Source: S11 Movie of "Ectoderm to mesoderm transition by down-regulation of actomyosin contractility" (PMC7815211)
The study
The authors compare ectoderm and mesoderm from early Xenopus gastrulae, as single cells, small groups and tissue explants, and test how regulators of the Rho/Rock pathway affect cell and tissue behaviour.

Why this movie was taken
It is the untreated control mesoderm in a tissue explant assay. A piece of mesoderm (prechordal, taken from the anterior mesoderm at about stage 10.5) was left to heal and round up for 45 min on a non-adhesive dish, then moved to a glass-bottom dish coated with fibronectin and filmed from the start of the clock. Single panel: bright field (grey; the thick tissue looks dark) merged with blue fluorescence of Hoechst-labelled nuclei. 10x objective, one image every 2.5 min; the printed clock (h:min:s) runs from 00:00:00 to 02:52:30. Some frames in the file are repeats. The scale bar has no label; it is probably 100 µm, as in the matching figure, but this is not stated for the movie.

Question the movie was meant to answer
How do the outline and area of a control mesoderm explant, and the arrangement of its nuclei, behave over time on fibronectin?

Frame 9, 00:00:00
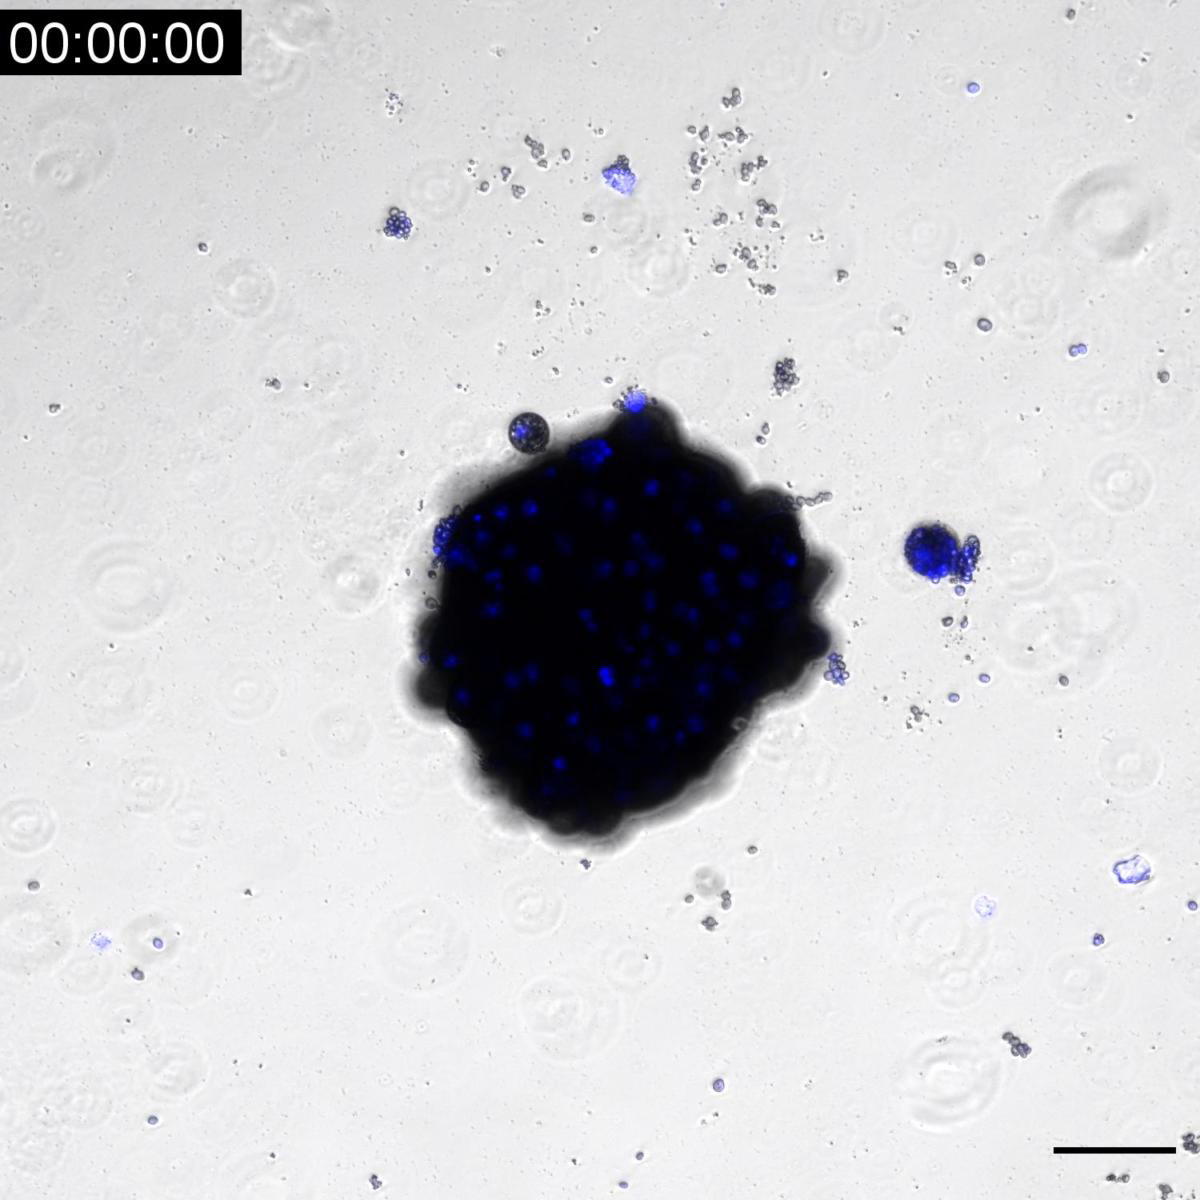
The explant is a ball of prechordal mesoderm that has healed and rounded up and now rests on fibronectin, with no visible spreading yet. Its yolk-filled cells stack so deeply that the compact centre blocks the transmitted light. Rounded cells bulge from the margin, giving a scalloped outline about three and a half scale-bar lengths across, and no flat protrusions are resolved on the substrate. Hoechst marks scattered nuclei, probably only those nearest the objective, so they are a sample of the cells rather than a count.

In the gastrula, this mesoderm migrates collectively over the fibronectin-lined blastocoel roof. Integrins grip the matrix and actin-driven protrusions pull cells forward, while cadherins hold neighbours together. Rho/Rock-driven myosin contractility adds cortical tension, which tends to keep cells and tissue round. The explant sets these forces against each other: if matrix adhesion and protrusion prevail, the tissue should flatten and its nuclei move apart; if cohesion and tension prevail, it should stay compact. As the untreated control, it gives the baseline for judging Rho/Rock perturbations.

The granule clusters and round bodies outside are probably yolk and cells shed during dissection; some carry Hoechst-channel signal, so not every bright spot there is a nucleus.

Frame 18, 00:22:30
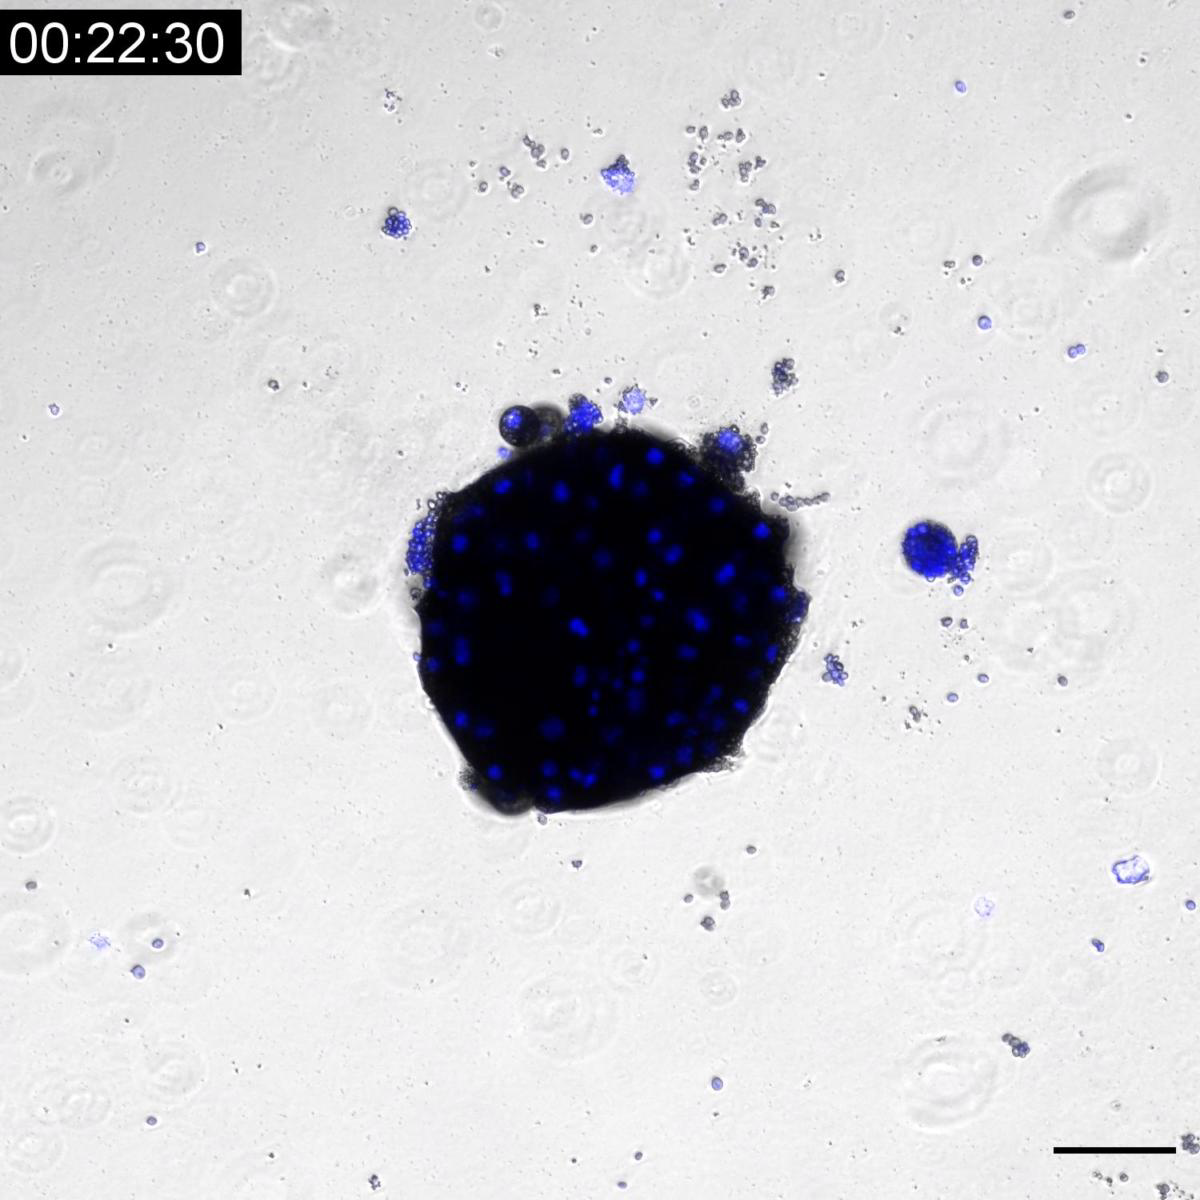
The mesoderm consolidates at its margin while its underside settles and spreads on fibronectin. The cells that bulged from the margin have been drawn into line with their neighbours, first along the lower edge by about 10 min and along the upper edge by about 20 min. The scalloped contour is now a smooth, slightly angular arc, with one rounded cell still protruding at the lower left. The silhouette is no wider than at the start, and its area is about 5% smaller. Such smoothing fits cadherin contacts enlarging while cortical tension minimises free surface, continuing the rounding begun before plating.

Under this unchanged outline, the nuclei that can be followed move steadily apart, by about a fifth, look crisper and reach closer to the edge. The curved underside is therefore probably flattening onto the substrate and its basal cells spreading, so attachment is likely even though no broad lamellipodia are resolved. The tissue coming into focus also sharpens the outline, so part of the apparent narrowing may be loss of out-of-focus bulges. Granular clumps and rounded cells collect outside the upper margin, probably shed or excluded from the cohesive mass.

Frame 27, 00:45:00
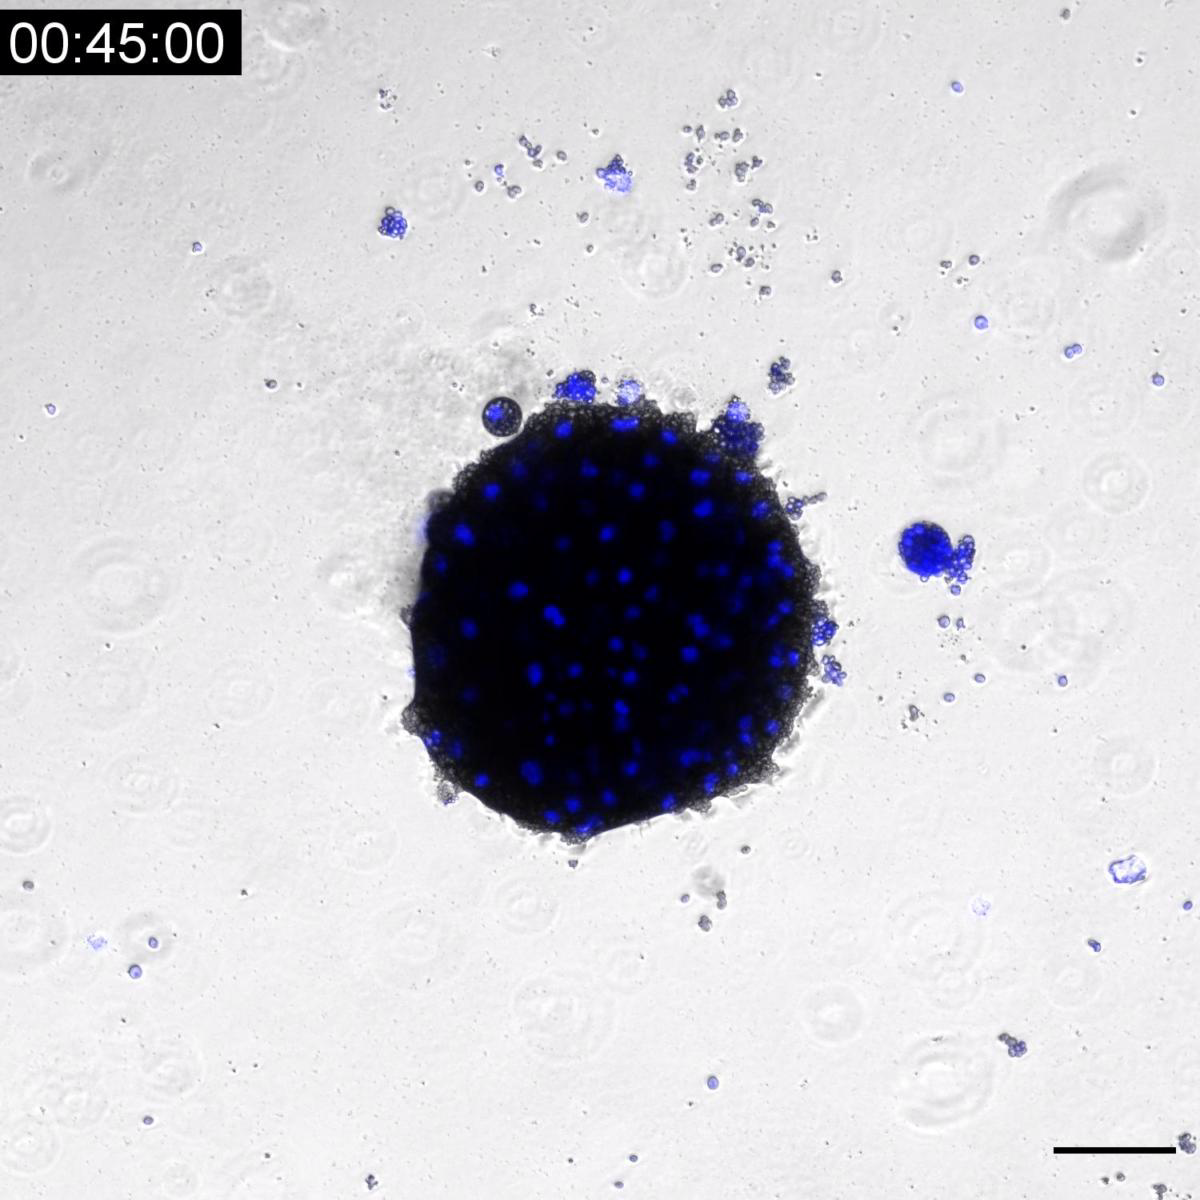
The mesoderm now spreads visibly at its margin on fibronectin, modestly and as one cohesive sheet. Around 30 min rounded cells bulge from the right margin. By 37–40 min the angular outline has become nearly circular, with a thinner, granular rim in which single yolk platelets can be resolved. Small ragged projections now lie on the substrate, probably short protrusions of marginal cells. This strengthens the case for attachment: integrin-based traction is probably starting to offset tissue tension at the edge, while the opaque centre remains many cells deep.

Nuclei now sit close to the margin. Interior ones keep a recognisable arrangement but move apart by roughly another fifth, so the basal layer is still spreading and its neighbours are not dispersing. The footprint is only about 15–20% larger than at 22 min, close to 10% above its starting size.

Spreading is not uniform or irreversible. Between 40 and 45 min the left margin pulls inward and becomes smooth and steep, while the right, upper and lower margins hold or advance. Local loss of adhesion under contractile tension would explain this, but a directional shift of the whole explant could contribute.

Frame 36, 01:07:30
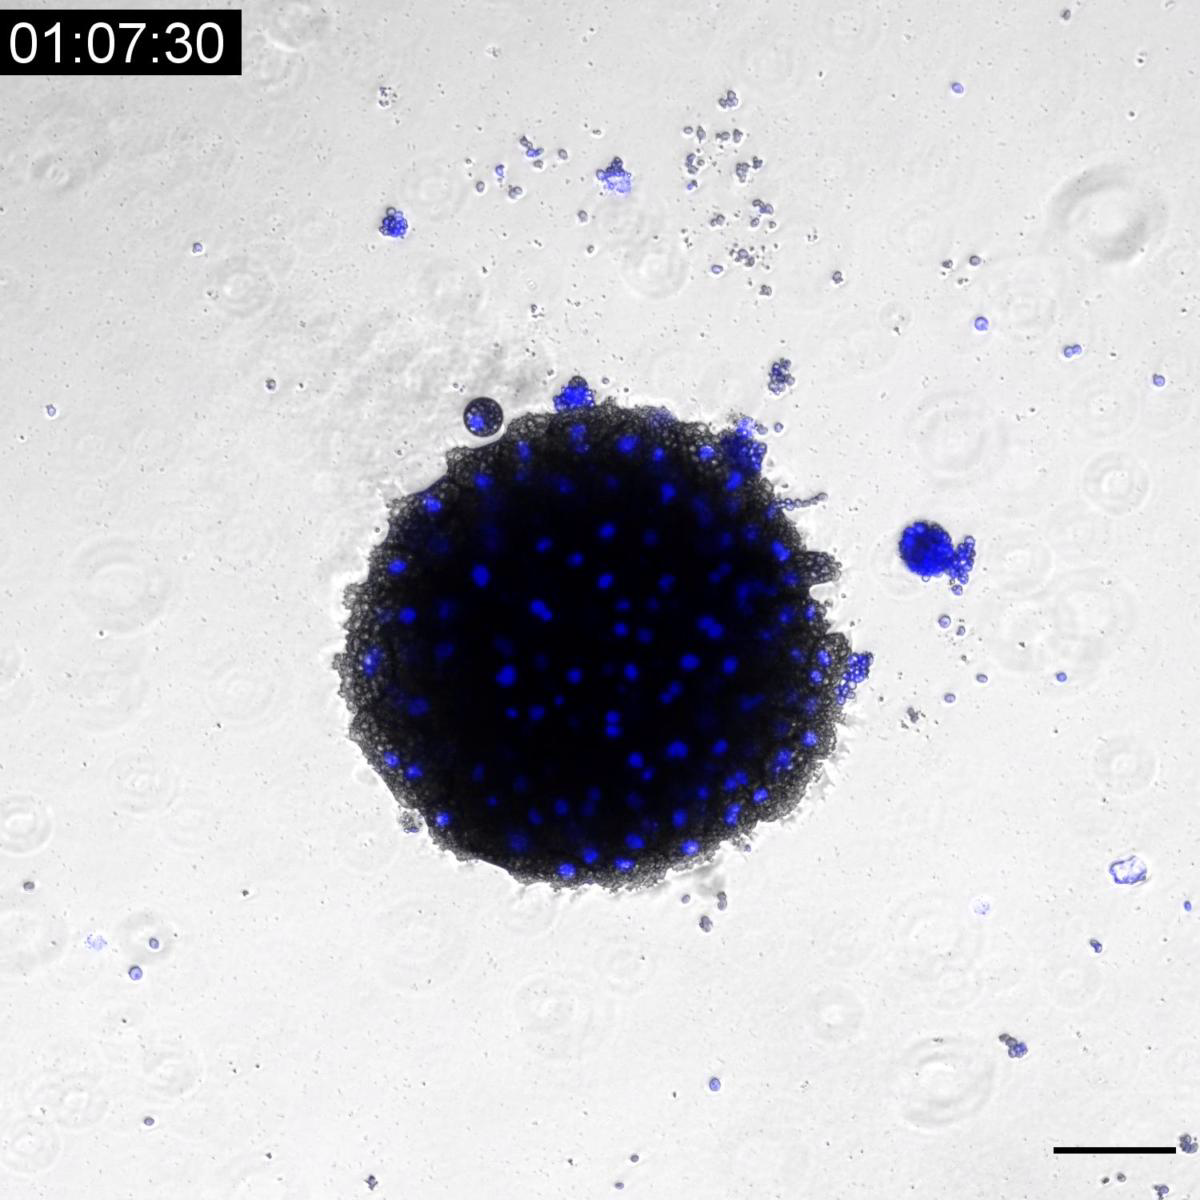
The mesoderm now spreads on fibronectin in all directions, and adhesion and protrusion prevail over tissue tension. First, though, contraction won once more: by 47 min cells along the upper and right margins had rounded up and bulged, and by 50 min these edges had been pulled in smooth and steep, leaving strands and a small cell-like clump outside and the footprint almost a tenth smaller. From 52 min the left edge advanced, then the whole perimeter. The footprint is now roughly 40% above that low point and about 30% larger than at 45 min. The shifting sites of withdrawal favour unstable adhesion under tension over a simple drift, although some displacement also occurred.

A continuous translucent rim, with yolk platelets and scattered nuclei, shows that the edge has thinned, while the centre stays opaque and deep. Recognisable central nuclei have moved apart by about a fifth yet keep their arrangement, so the basal layer is stretching as a sheet rather than scattering. Cadherin contacts probably transmit pull from the margin inward; basal cells crawling or cells inserting from above could contribute.

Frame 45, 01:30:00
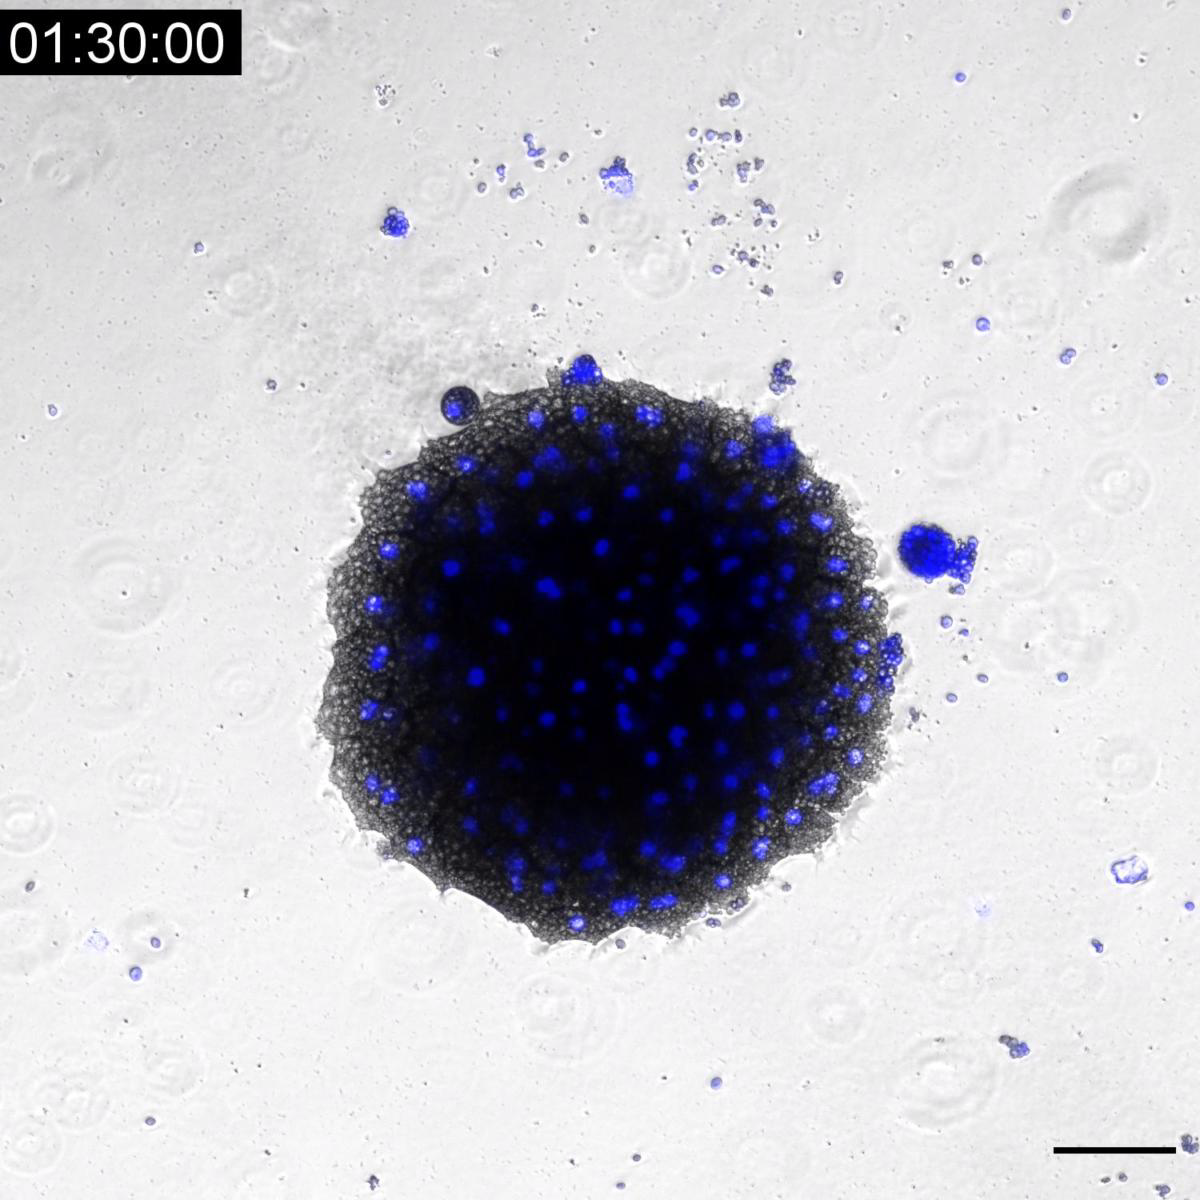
The mesoderm keeps spreading as one cohesive sheet, and its footprint is now roughly 30% larger than at 67 min. Loose debris stays in place while the margin advances on all sides, nudging a shed cell ahead of it, so this is expansion rather than drift.

Advance is pulsatile. The left margin pulls in briefly at 70 min and again at 77 min, when concave arcs hang between pointed projections; the upper margin follows at 85 min. Each recovers within about 5–10 min. The points are probably cells still gripping fibronectin while actomyosin tension draws in the edge between them, so adhesion and contractility still compete, with losses now short-lived.

Most growth is in the translucent rim, now wider and lined with nuclei; the deepest opaque core has barely widened, which fits deep tissue thinning outward. Central nuclei separate unevenly, some nearby pairs by up to half, but keep recognisable neighbours. Such local differences suggest cells may be inserting or crawling between some neighbours, as well as uniform stretch.

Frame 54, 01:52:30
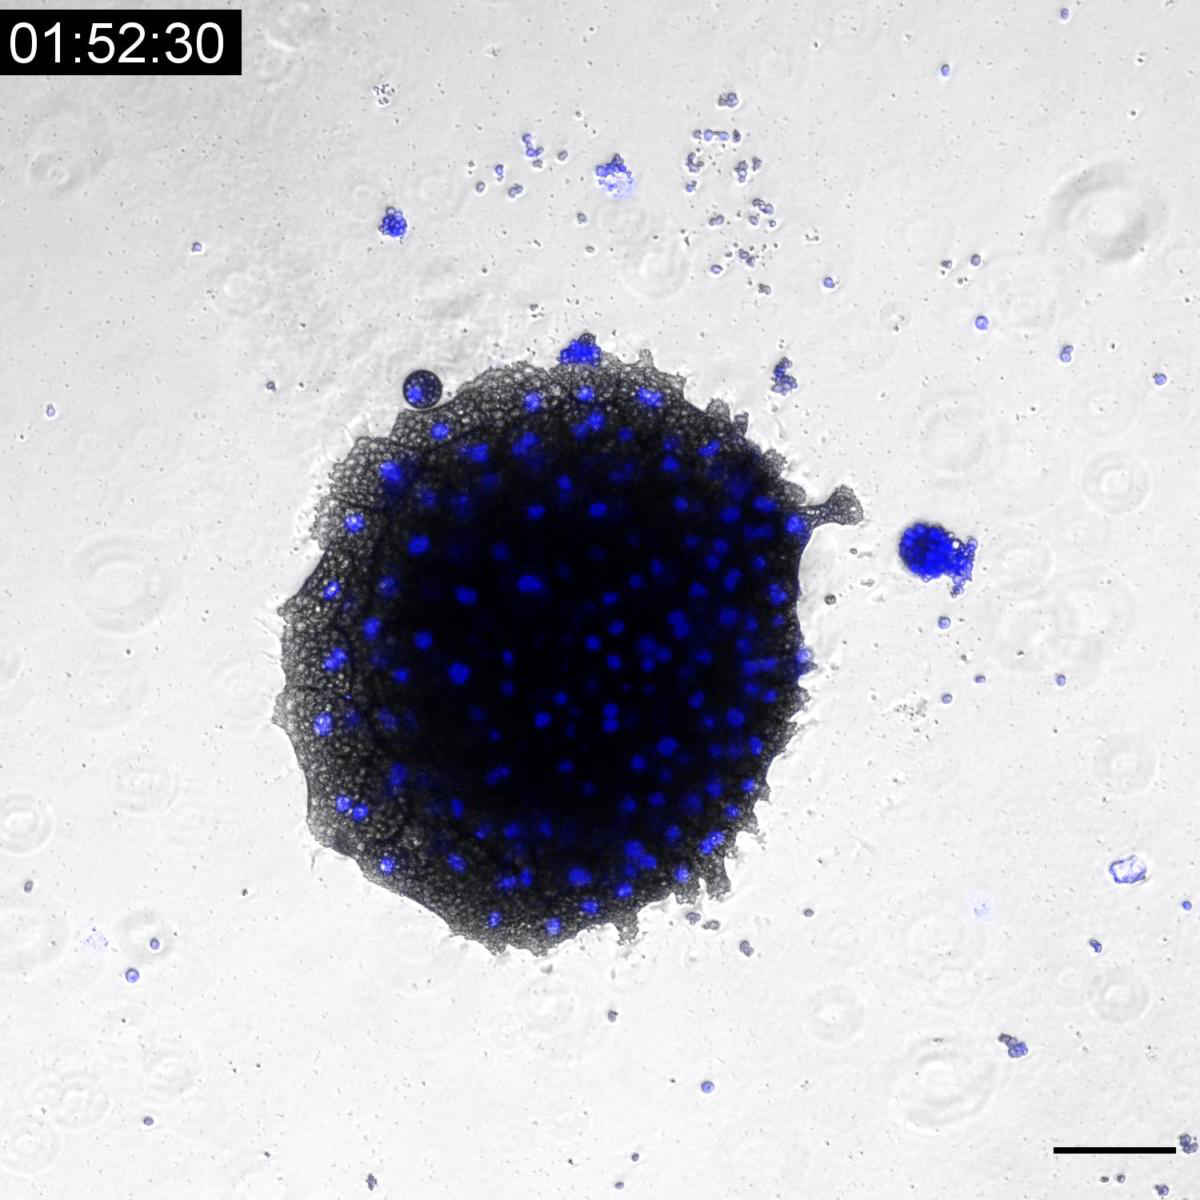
The mesoderm loses its grip along one flank, showing that spreading remains reversible. The sheet expands on nearly all sides until 102 min, when its footprint is slightly over twice its starting size. Within one 2.5 min interval, by 105 min, the right margin withdraws and becomes steep and dark, its translucent rim collapses, and the footprint falls by about 14%. Spindle-shaped cells are left stretched outward, while others along the edge have rounded up. This speed suggests stored tissue tension released by adhesion failure, rather than cells crawling back; in related mesendoderm, blocking integrin binding to fibronectin likewise makes the tissue retract (PMC11360141).

Short projections regrip locally by 110 min, but the margin then withdraws further. At the upper right, a yolk-filled extension holds its tip in place while the tissue recedes, drawing its base into a stalk. The nucleus sits at the base, so this looks like a tethered part of a cell rather than a departing cell.

The left margin keeps advancing while debris stays put. Nuclei there separate, and those on the right crowd toward the edge, so the sheet is shifting leftward. The footprint is now about the same as at 90 min. Unlike the brief withdrawals before 90 min, this loss has persisted for at least 7.5 min.

